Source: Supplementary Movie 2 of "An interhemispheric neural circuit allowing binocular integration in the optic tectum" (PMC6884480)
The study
The authors work with zebrafish larvae and a transgenic line (ITN Gal4) labelling intertectal neurons (ITNs), cells whose neurites connect the left and right optic tectum, a main visual area of the midbrain. They image these neurons, remove some with a two-photon laser, and film behaviour with live prey.

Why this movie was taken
It is an example from the behaviour tests after ablation; Supplementary Movie 1 shows an unablated control larva. Here 12 ITNs in the right ITN nucleus were ablated; the methods place ablation at 4 days post-fertilization (dpf), in ITN Gal4, UAS:GCaMP3 larvae. The larva is filmed at 6 dpf in a dish with paramecia, after being fed paramecia at 5 dpf. Single panel, greyscale, no fluorescence readout; the methods describe dark-field infrared (850 nm) LED-ring lighting and filming at 100 frames per second. The movie is slowed down 10 times. No clock or scale bar is mentioned.

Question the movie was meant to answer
How does a larva lacking some ITNs move and behave around prey, compared with an unablated larva?

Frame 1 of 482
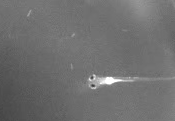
This larva hunts by sight, and the experiment asks what it can still do with part of the link between its visual midbrain halves removed. In larval zebrafish, essentially all retinal ganglion cell axons cross the midline, so each optic tectum mainly maps the opposite eye's view. Small moving prey activates tectal and pretectal circuits, and brainstem and spinal motor circuits then converge the eyes, turn the body and drive short approach swims until a strike. When prey lies ahead, both eyes may see it, so the two tecta probably need to exchange information, and ITNs are candidates to carry it. This animal lost 12 ITNs from the right nucleus two days ago; the other ITNs, retinas and motor circuits should be largely spared, though the movie cannot show this.

At this moment the larva is between swim bouts or just before one: its tail trails straight, with no bend that would signal a turn. Several paramecia swim as slender rods ahead and to one side (its right, if seen from above), the nearest probably about a millimetre from the snout. Prey is therefore available, but one frame shows no orienting, and eye convergence cannot be judged confidently without a comparison.

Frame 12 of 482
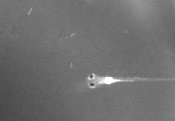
The larva is drifting slowly forward while its body yaws a few degrees toward the side where the paramecia are, with no tail beat strong enough to count as a swim bout. Its head and tail shift gently in opposite directions around the swim bladder, a little at a time rather than in a burst. The nearest paramecium swims only slightly and stays well off the head axis, so this small yaw does not bring it in line with the snout.

A visually driven orienting turn in larval zebrafish is usually a brief, clear tail bend from unilateral brainstem and spinal drive, and that is absent here. The motion could be residual glide from an earlier bout, weak tail or pectoral fin activity, or water flow. The eye nearer the prey looks tilted inward throughout, but neither eye makes a clear new convergence movement. The direction fits prey interest without proving it, and says nothing yet about the ablation.

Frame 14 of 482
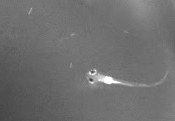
The larva now starts a real motor bout, bending its tail strongly toward the side where the paramecia lie and swinging its head the same way. The yaw is about 15 degrees, at least halving the angle between snout and nearest prey, with almost no forward travel. If every recorded frame was kept, this took about 20 ms. The tail base stays fairly straight and the bend is concentrated caudally, which resembles a J-turn, the small reorienting movement larvae use in hunting. Such turns are thought to need asymmetric brainstem commands that recruit spinal motor neurons and tail muscle on one side.

The eyes make no clear new convergence movement with this turn. The eye nearer the prey was already tilted inward, and the farther eye keeps its slight inward angle of roughly 10 to 15 degrees, so if this larva is converged it probably began hunting before the movie opens. The shape and direction of the turn are therefore the better evidence for prey-directed movement over passive drift. They suggest this larva can still start orienting despite its missing ITNs; whether pursuit follows is not yet shown.

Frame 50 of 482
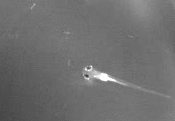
The larva finishes its orienting turn with a second tail flick to the same side and then holds still, probably in the pause between hunting bouts when it can look at the prey again before committing to the next movement. The tail nearly straightens by frame 16, hooks toward the prey side again at frames 17 and 18, then relaxes. Repeated bends on one side, far back on the tail, are the mark of J-turns in other larvae [PMC3675323], so this strengthens that reading. The rest of the tail straightens more slowly, as expected when spinal drive has stopped and water and body elasticity damp what remains. The body yaws only about 5 degrees more and moves forward some 4% of its length, then is almost motionless from about frame 32. The nearest paramecium, which itself shifts only a little, is now roughly 0.7 mm from the snout and within some 10 to 15 degrees of its direction.

Both eyes keep their inward tilt through this quiet period. In other larvae, convergence is typically sustained between bouts of a hunt. Pursuit has probably been primed, but no approach swim has followed yet. The ITNs that remain, or pathways that bypass them, are evidently sufficient for this apparent orienting step.

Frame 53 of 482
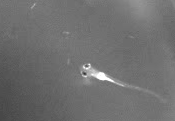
The larva breaks its pause and launches a forward swim bout, which looks like the first approach step of the hunt. A bend toward the prey side appears partway down the tail, moves to the tip one frame later, and is replaced by a curve to the opposite side. This alternation distinguishes it from the earlier one-sided turn: spinal circuits are now probably driving left and right muscle in turn, with head-to-tail delays that send a wave backward and push the body forward. If every frame was kept, this takes about 30 ms.

The body has advanced only slightly so far, narrowing the gap to the nearest paramecium by roughly a tenth, while the head yaws a few more degrees toward it. Both eyes stay angled inward, supporting a visually guided approach over spontaneous swimming. The remaining tectal and bypass pathways can thus apparently link orienting to approach; capture is untested.

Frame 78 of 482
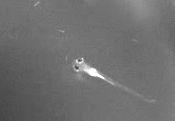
The larva pursues the paramecium in two short swim bouts with a pause between them, correcting its heading as it closes in. The first bout is weak: most of its travel is over within about four frames, then the body slows and lies still with a nearly straight tail around frames 65 to 70. A second bout follows, with a strong bend of the rear tail toward the prey side at frame 74, repeated more weakly at frame 77. By frame 78 the tail has nearly straightened, and the body has moved forward and yawed about 6 degrees.

The paramecium has meanwhile moved slightly, yet the gap has shrunk by roughly 40% since frame 53, to about 0.35 mm for a 4 mm larva, and the prey lies within a few degrees of the head axis. Both eyes remain angled inward. Other larvae usually strike when prey is central and 0.3 to 0.7 mm away [PMC7550190], so this prey is already in striking range, and no strike comes. The pause probably lets visual circuits update the prey's position before brainstem circuits release another bout. With prey almost straight ahead, both tecta may need to contribute, so this step, strike or hold, tests the ablation more directly than the orienting did.

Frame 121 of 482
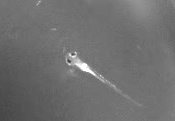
The larva keeps pursuing in steps. It coasts and relaxes its tail, makes one more bout, then pauses again, without striking although the prey is well within reach. Through frame 92 it only drifts while the tail straightens. By frame 99 the rear tail is strongly bent toward the prey side again, and by frame 107 the body has moved forward, yawed several degrees that way and almost stopped.

The paramecium is swimming too, forward and toward that same side. The bout brings it nearly onto the head axis and to about 0.2 mm from the snout; by frame 121 it has slipped about 10 degrees off, with the gap a little wider. Overall the gap has still shrunk by roughly a quarter.

Both eyes stay angled inward, so the hunting state probably persists. The turn matches the prey's motion, suggesting that visual updating between bouts still steers brainstem turning commands despite the missing ITNs. What has not followed is the capture swim, with prey close and almost central throughout this interval. That could be hesitation caused by the ablation or ordinary re-aiming; only comparison with controls could separate them.

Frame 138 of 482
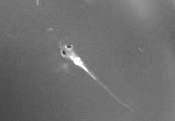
The larva ends its pause with another bout that re-aims it and carries its snout almost to the paramecium, so the hunt continues at very close range. It stays nearly still through frame 127. A shallow S-shaped bend runs along the tail at frame 129, then the rear tail hooks strongly toward the prey side at frame 130, straightens at 131 and hooks the same way again at 132. A weaker hook remains at 135 and is nearly gone at 138. Repeated one-sided flicks suggest right-biased spinal drive (if seen from above), lasting roughly 100 ms if no frames were dropped.

The larva yaws about 10 degrees and advances about a tenth of its body length. The paramecium, which had slipped to that side, is brought back close to the head axis, and the gap falls from nearly 0.3 mm to about 0.1 mm. Both eyes remain angled inward.

The steering is therefore accurate: brainstem commands still correct for a prey's drift despite the missing ITNs. The bout ends as a re-aiming step, with no visible lunge or engulfing, and a faint rod still projects in front of the snout. A second paramecium, nearly 1 mm away, also comes near the line of sight, but the larva's position and turn fit the closer one.

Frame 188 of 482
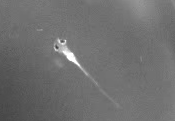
The larva finishes gliding, pauses, then makes a short forward bout that pushes its snout up to the paramecium it has been pursuing, without a visible strike. It drifts slowly ahead until about frame 163 as its tail straightens, then holds nearly still with the prey only about 0.15 mm in front and close to the head axis. Around frames 182 to 185 small tail bends alternate, and by frame 188 the body has advanced roughly 5% of its length with almost no yaw, as expected when spinal drive is weak and balanced between left and right.

The paramecium meanwhile slides a little toward the original prey side, and by frame 188 its rod overlaps the snout just in front of that eye. It is still visible there, so it has not been swallowed. Prey at another depth, above or below the mouth, would look the same from this view.

A more distant paramecium crosses the head axis to the other side and ends some 12 degrees off without drawing a turn. Both eyes stay angled inward. Hunting drive and attention to one prey thus probably persist with fewer ITNs, while the strike that usually follows from such a central, close position does not come.

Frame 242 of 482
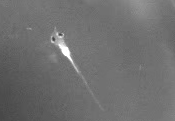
The larva makes another small re-aiming turn toward the paramecium at its snout, so it is still hunting the same prey and still not striking. It lies almost still until about frame 206. The rear of the tail then hooks toward the original prey side in repeated flicks, clearest at frames 212, 215 and 218, while its base stays fairly straight: the J-turn form again. By frame 224 the bout is nearly over: the head has yawed roughly 10 degrees that way and the body has advanced some 5% of its length. The turn follows the prey, which had slipped to that side of the snout. A more distant paramecium swims off and is left over 40 degrees to the other side.

The close prey becomes a clearer spike ahead of the snout between frames 224 and 242, while the larva barely moves, so the paramecium is swimming forward under its own power and has not been swallowed. Both eyes still angle inward, so hunting drive probably persists. Fine orienting at very close range is therefore repeated instead of being followed by capture; whether the missing ITNs contribute to this delay cannot be judged without the control.

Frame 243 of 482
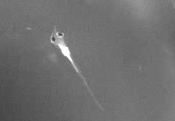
The larva stays in its pause between bouts: over this single frame, about 10 ms if none were dropped, its head and trunk hold position and no new tail bend appears. Spinal motor circuits are therefore probably not driving a bout yet. Both eyes keep their inward angle, so the hunting posture persists without a strike.

The close paramecium still projects ahead of the snout, and its tip reaches at most slightly farther forward, a shift too small to separate from frame-to-frame flicker. A more distant paramecium also shifts only slightly and draws no visible turn. An interval this short cannot show whether the larva is re-aiming, preparing to strike or losing interest, so it says nothing new about the missing ITNs.

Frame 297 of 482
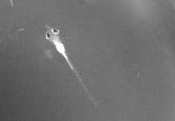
The larva keeps working on the close prey but still does not strike. It hardly moves until about frame 270, then slips forward roughly 4% of its body length by frame 279 and slightly farther by frame 297, with almost no net yaw. No strong tail bend is visible, so weak tail or pectoral fin drive, or gliding after a brief bout, probably moved it. Both eyes stay angled inward, and it ignores the distant paramecium swimming away.

The close paramecium meanwhile pivots steadily, from pointing ahead to lying obliquely across the snout, bringing its centre within about a tenth of a millimetre of the snout and close to the head axis. It begins turning while the larva is almost still, so it is swimming, not being carried by the larva's own flow.

Prey so close and central would often invite a strike. The missing ITNs could weaken that binocular decision, but the prey could equally lie above or below the mouth, which this view cannot show.

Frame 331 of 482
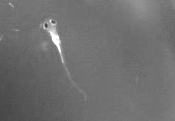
The larva launches another bout, but it swims past the close prey and does not capture it. It holds nearly still through frame 314 while the paramecium keeps pivoting and glides sideways across the snout, toward the eye away from the original prey side. This drift begins before the larva moves, so it is the prey that crosses the midline.

The larva advances weakly by frame 320, then more strongly between 325 and 331. The rear tail hooks strongly toward the original prey side at frames 316 and 329, and an S-shaped bend follows, suggesting spinal drive that alternates but is stronger on that side. It travels roughly a tenth of its body length and yaws about 10 degrees away from the paramecium, which ends beside the far eye, apparently uneaten.

Prey crossing the midline shifts representation between tecta, so missing ITNs could impair this correction. Alternatively, the larva may be aborting or missing normally, or the yaw may be transient mid-stroke recoil. Both eyes still appear angled inward, so hunting has not clearly ended.

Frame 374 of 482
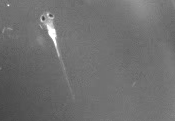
The larva has ended the bout by gliding past the close paramecium, without a visible strike or any turn back. Most of its advance, about 8% of body length, is over by frame 338. Spinal drive has probably stopped, and drag slows the body to a creep while the tail straightens. The head yaws a few more degrees away from the prey and stays there, so my suggestion of transient mid-stroke recoil now looks unlikely.

The paramecium stays nearly in place but keeps slowly pivoting, so the larva's own advance leaves it behind the far eye, close to the trunk. Both eyes still appear angled inward, which would sharpen vision ahead at the cost of the rear view, so this prey may be leaving sight.

If filmed from above, that eye feeds mainly the right tectum, the ablated side. A weakened handover between tecta could explain the failed correction, but control larvae also miss or abort, so this single pass cannot decide.

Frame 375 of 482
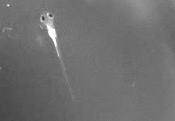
The larva stays in its pause after the failed approach: over this one frame, about 10 ms if none were dropped, its head and trunk hold position and its tail stays nearly straight, so spinal circuits are probably not driving a new bout. Both eyes keep their inward tilt, which means the larva has not visibly left the hunting posture even though the prey now lies behind the far eye, beside the front of the trunk.

That paramecium keeps almost the same place and angle, with any shift no larger than frame-to-frame flicker, and the other paramecia farther off on the same side draw no turn. Larvae that abandon a hunt typically let their eyes diverge again, so the eyes' next movement will be a better test of whether this one has ended. This interval is too short to show that, or to add anything about the missing ITNs.

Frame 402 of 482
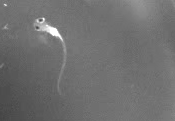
The larva ends its long pause with the largest and fastest turn so far, toward the side where the close paramecium had been left behind. It is almost motionless through frame 400, then by frame 402 its head has yawed about 45 degrees, pivoting around the swim bladder with little forward travel. If no frames were dropped, that took about 20 ms. The bend starts close to the trunk and curves back near the tip, unlike the earlier caudal hooks, so brainstem commands probably recruited much more of the trunk and tail muscle on that side.

During the pause the paramecium drifts in until it lies against, or in line with, the flank beside the front of the trunk. A touch or water-motion response to it is therefore a real possibility, alongside a late visual reorientation, a turn toward the more distant paramecia, now about 30 degrees off the snout rather than abeam, or a spontaneous turn. The close paramecium is no longer visible at frame 402: the head may hide it or flow may have displaced it.

The outer eye stays strongly inward through frame 401 and is still angled inward, perhaps less so, at 402; the inner one is unclear. If filmed from above and visually driven, this leftward turn suggests the right tectum still commands turning, which weakens my failed-handover idea.

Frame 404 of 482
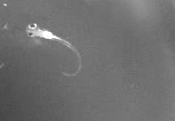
The larva turns its large reorientation into forward thrust: the strong bend now travels down the body as a wave instead of only swinging the head. At frame 403 nearly the whole tail curves toward the turn side, and by 404 the region behind the trunk has straightened while the rear tail is hooked to that same side. Spinal circuits are probably activating muscle segments from head to tail on that side, with water pushed by the rear tail driving the body forward about a tenth of its length, in roughly 20 ms if no frames were dropped.

The head yaws another 20 degrees or so, then swings back about 10, probably as recoil. One of the distant objects, probably paramecia, now lies within about 10 degrees of the head axis, so a turn to new prey is possible. The outer eye, however, is angled inward visibly less than in the pause before the turn, which would fit a hunt being given up as the larva turns away. Coincidence or an escape-like turn also remains possible. Vigorous turning toward this side clearly survives the ablation; its visual accuracy remains untested.

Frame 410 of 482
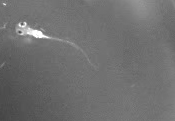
The larva now settles into swimming, as spinal circuits probably drive left and right muscle in turn. The large one-sided hook unrolls toward the tail tip by frame 406, then the tip flicks to the opposite side, back, and across again on successive frames. If none were dropped, one cycle takes about 20 ms, fast enough that 100 frames per second may undersample it. The head recoils about 10 degrees, then returns almost to its earlier heading, as expected for thrust rather than more turning. The body advances roughly 12% of its length.

The gap to the nearest distant object, probably paramecia, is roughly halved and it lies almost on the head axis. The outer eye, though, stays less converged than in the pause before the turn, so the eyes do not support renewed pursuit; swimming away from an abandoned prey explains them better.

A short rod emerges beside the swim bladder, opposite the turn side, and lags as the body advances. It may be the lost close paramecium, which the turning head passed over or under, although a pectoral fin is possible. If so, the turn overshot that prey, making a late reorientation to it less likely.

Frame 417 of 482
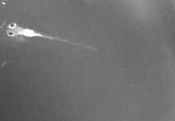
The larva ends its tail beating and begins to glide, as left-right spinal drive probably falls silent and drag takes over. Through frame 413 the bend still runs into the rear tail and the tip swings across to the opposite side and back. By frame 415 the tail is almost straight and stays so. Forward travel fades from nearly 2% of body length per frame to well under 1%, for about 11% in all. At most about 50 ms, if no frames were dropped, separates vigorous beating from a nearly straight tail.

The head yaws back roughly 10 degrees toward the earlier turn side, so the nearest probable paramecium, though closer, now lies some 30 degrees off the axis. This weakens my reading of accurate pursuit. The inner eye now lies almost parallel to the body axis, and the outer one appears to as well, though glare from its rim makes it harder to read. In other larvae, vergence falls back to baseline when a hunt is aborted [PMC6557330], so this swim probably belongs to the end of the hunt.

The rod beside the swim bladder lags the advancing body, then disappears against it, favouring a separate object over a fin without excluding fin folding. Capture is not visible.

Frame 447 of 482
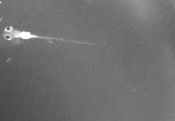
The larva finishes its glide and comes almost to rest, with spinal drive probably silent and drag and body elasticity straightening the tail by about frame 437. It covers roughly 5% of its body length, mostly by frame 432, slipping partly sideways toward the turn side and yawing only a few degrees that way.

The rod that vanished against the body emerges behind the swim bladder on the turn side, then moves tailward while the larva barely moves. It is probably the close paramecium, having crossed above or below the fish, uneaten. Its rearward place and independent motion effectively rule out my fin alternative.

The nearest paramecium ahead swims away to over 50 degrees off the snout, while another comes closer abeam on the turn side. Neither draws a turn, and the eyes stay near parallel instead of converging again. Pursuit has probably lapsed. Behaviour like this could be an ordinary pause, so it does not isolate an effect of the missing ITNs.

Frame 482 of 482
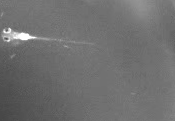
The larva stays in its pause to the end of the movie, with spinal swim circuits probably silent. Its tail stays straight, and the body creeps less than 2% of its length forward and yaws only a degree or two, which fits residual drift or weak fin activity.

The close paramecium swims steadily tailward past the nearly still body, now clearly uneaten. Another comes about a fifth nearer to the turn-side eye but slips behind it, while one on the other side swims away. None draws a turn, and the eyes remain unconverged as far as they can be resolved. This strengthens the view that the hunt is over, although prey beyond the snout would lie outside the field.

Across the movie, this larva turned, approached and re-aimed repeatedly but never visibly captured prey. That pattern would fit missing ITNs sparing orienting while impairing the strike decision, when prey is central and binocular. One hunt cannot show this, because control larvae also abort; strike rates across many hunts would.

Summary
Each retina sends prey images mainly to the opposite tectum. Tectal and pretectal circuits then recruit brainstem and spinal circuits for eye convergence, turns and swims, while ITNs probably share signals between tecta. Times assume 100 frames per second with none dropped, giving 4.8 s; distances assume a 4 mm larva.

The larva pursued one paramecium through nearly the whole movie. It made a caudal, J-like turn toward it (frames 12-18), then approached in short, repeatedly corrected bouts (50-138, 0.5-1.4 s). The prey was within about 0.5 mm and nearly ahead from about frame 56, and close to 0.1 mm at 138. The larva re-aimed at its snout (188-242) and paused. The prey then crossed the midline and the larva swam past it without capture (314-374, 3.1-3.7 s). A large, fast opposite turn and vigorous swim followed (400-417), then rest while the uneaten paramecium swam off along the tail (447-482).

The outer eye stayed strongly angled inward until about frame 401, then rotated outward with the last turn; by 417 the eyes were nearly parallel. The hunt probably ended there.

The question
This movie answers partly. A larva lacking 12 right ITNs can still swim vigorously, turn both ways (14, 402-410), hold its eyes inward (78, 243), and orient and approach accurately (50-138). What is missing is the capture swim: prey stayed within about 0.5 mm from frame 56 until it passed the far eye at 331, some 2.7 s, with no visible strike. In the unablated control (Supplementary Movie 1), the larva converged its eyes, approached in the same way, and struck roughly 0.1 s after the prey came within about 0.5 mm; the prey vanished some 60 ms later. The authors likewise describe this movie as failure to start a capture swim with prey in the binocular strike zone. The contrast points to strike initiation, not orienting or swimming. It cannot show that ablation caused it: this is one hunt per condition, prey depth is unknown, and the ablation is not visible.

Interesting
First, the larva held prey within striking range for about 2.7 s (56-331). Strike release might need agreement between tecta, weakened here. Confidence is low to moderate: prey could lie above or below the mouth, and intact larvae abort more than half of their hunts [PMC6557330], with a long final pause of about 0.5 s against 0.06 s before strikes [PMC3675323]. Filming from the side and above, across many hunts with control-ablated siblings, would test it.

Second, the larva failed to follow when prey crossed its midline, yawing away (314-374). Transfer between tecta could be impaired; other work proposes that intertectal inhibition helps correct small displacements of prey from the midline [PMC7550190]. The later leftward turn argues against a simple turning deficit. Confidence is low. Moving virtual prey across the midline in both directions, after left or right ablation, would reveal any asymmetry.

Third, the eyes left their inward posture during the final turn (401-417), not while prey waited at the snout. The larva therefore probably kept its hunting state through the whole delay, as if ready but unable to release the strike. Confidence is moderate for the outward rotation, low for its cause or link to ITNs. High-resolution eye tracking with tectal calcium imaging could time disengagement against prey position.

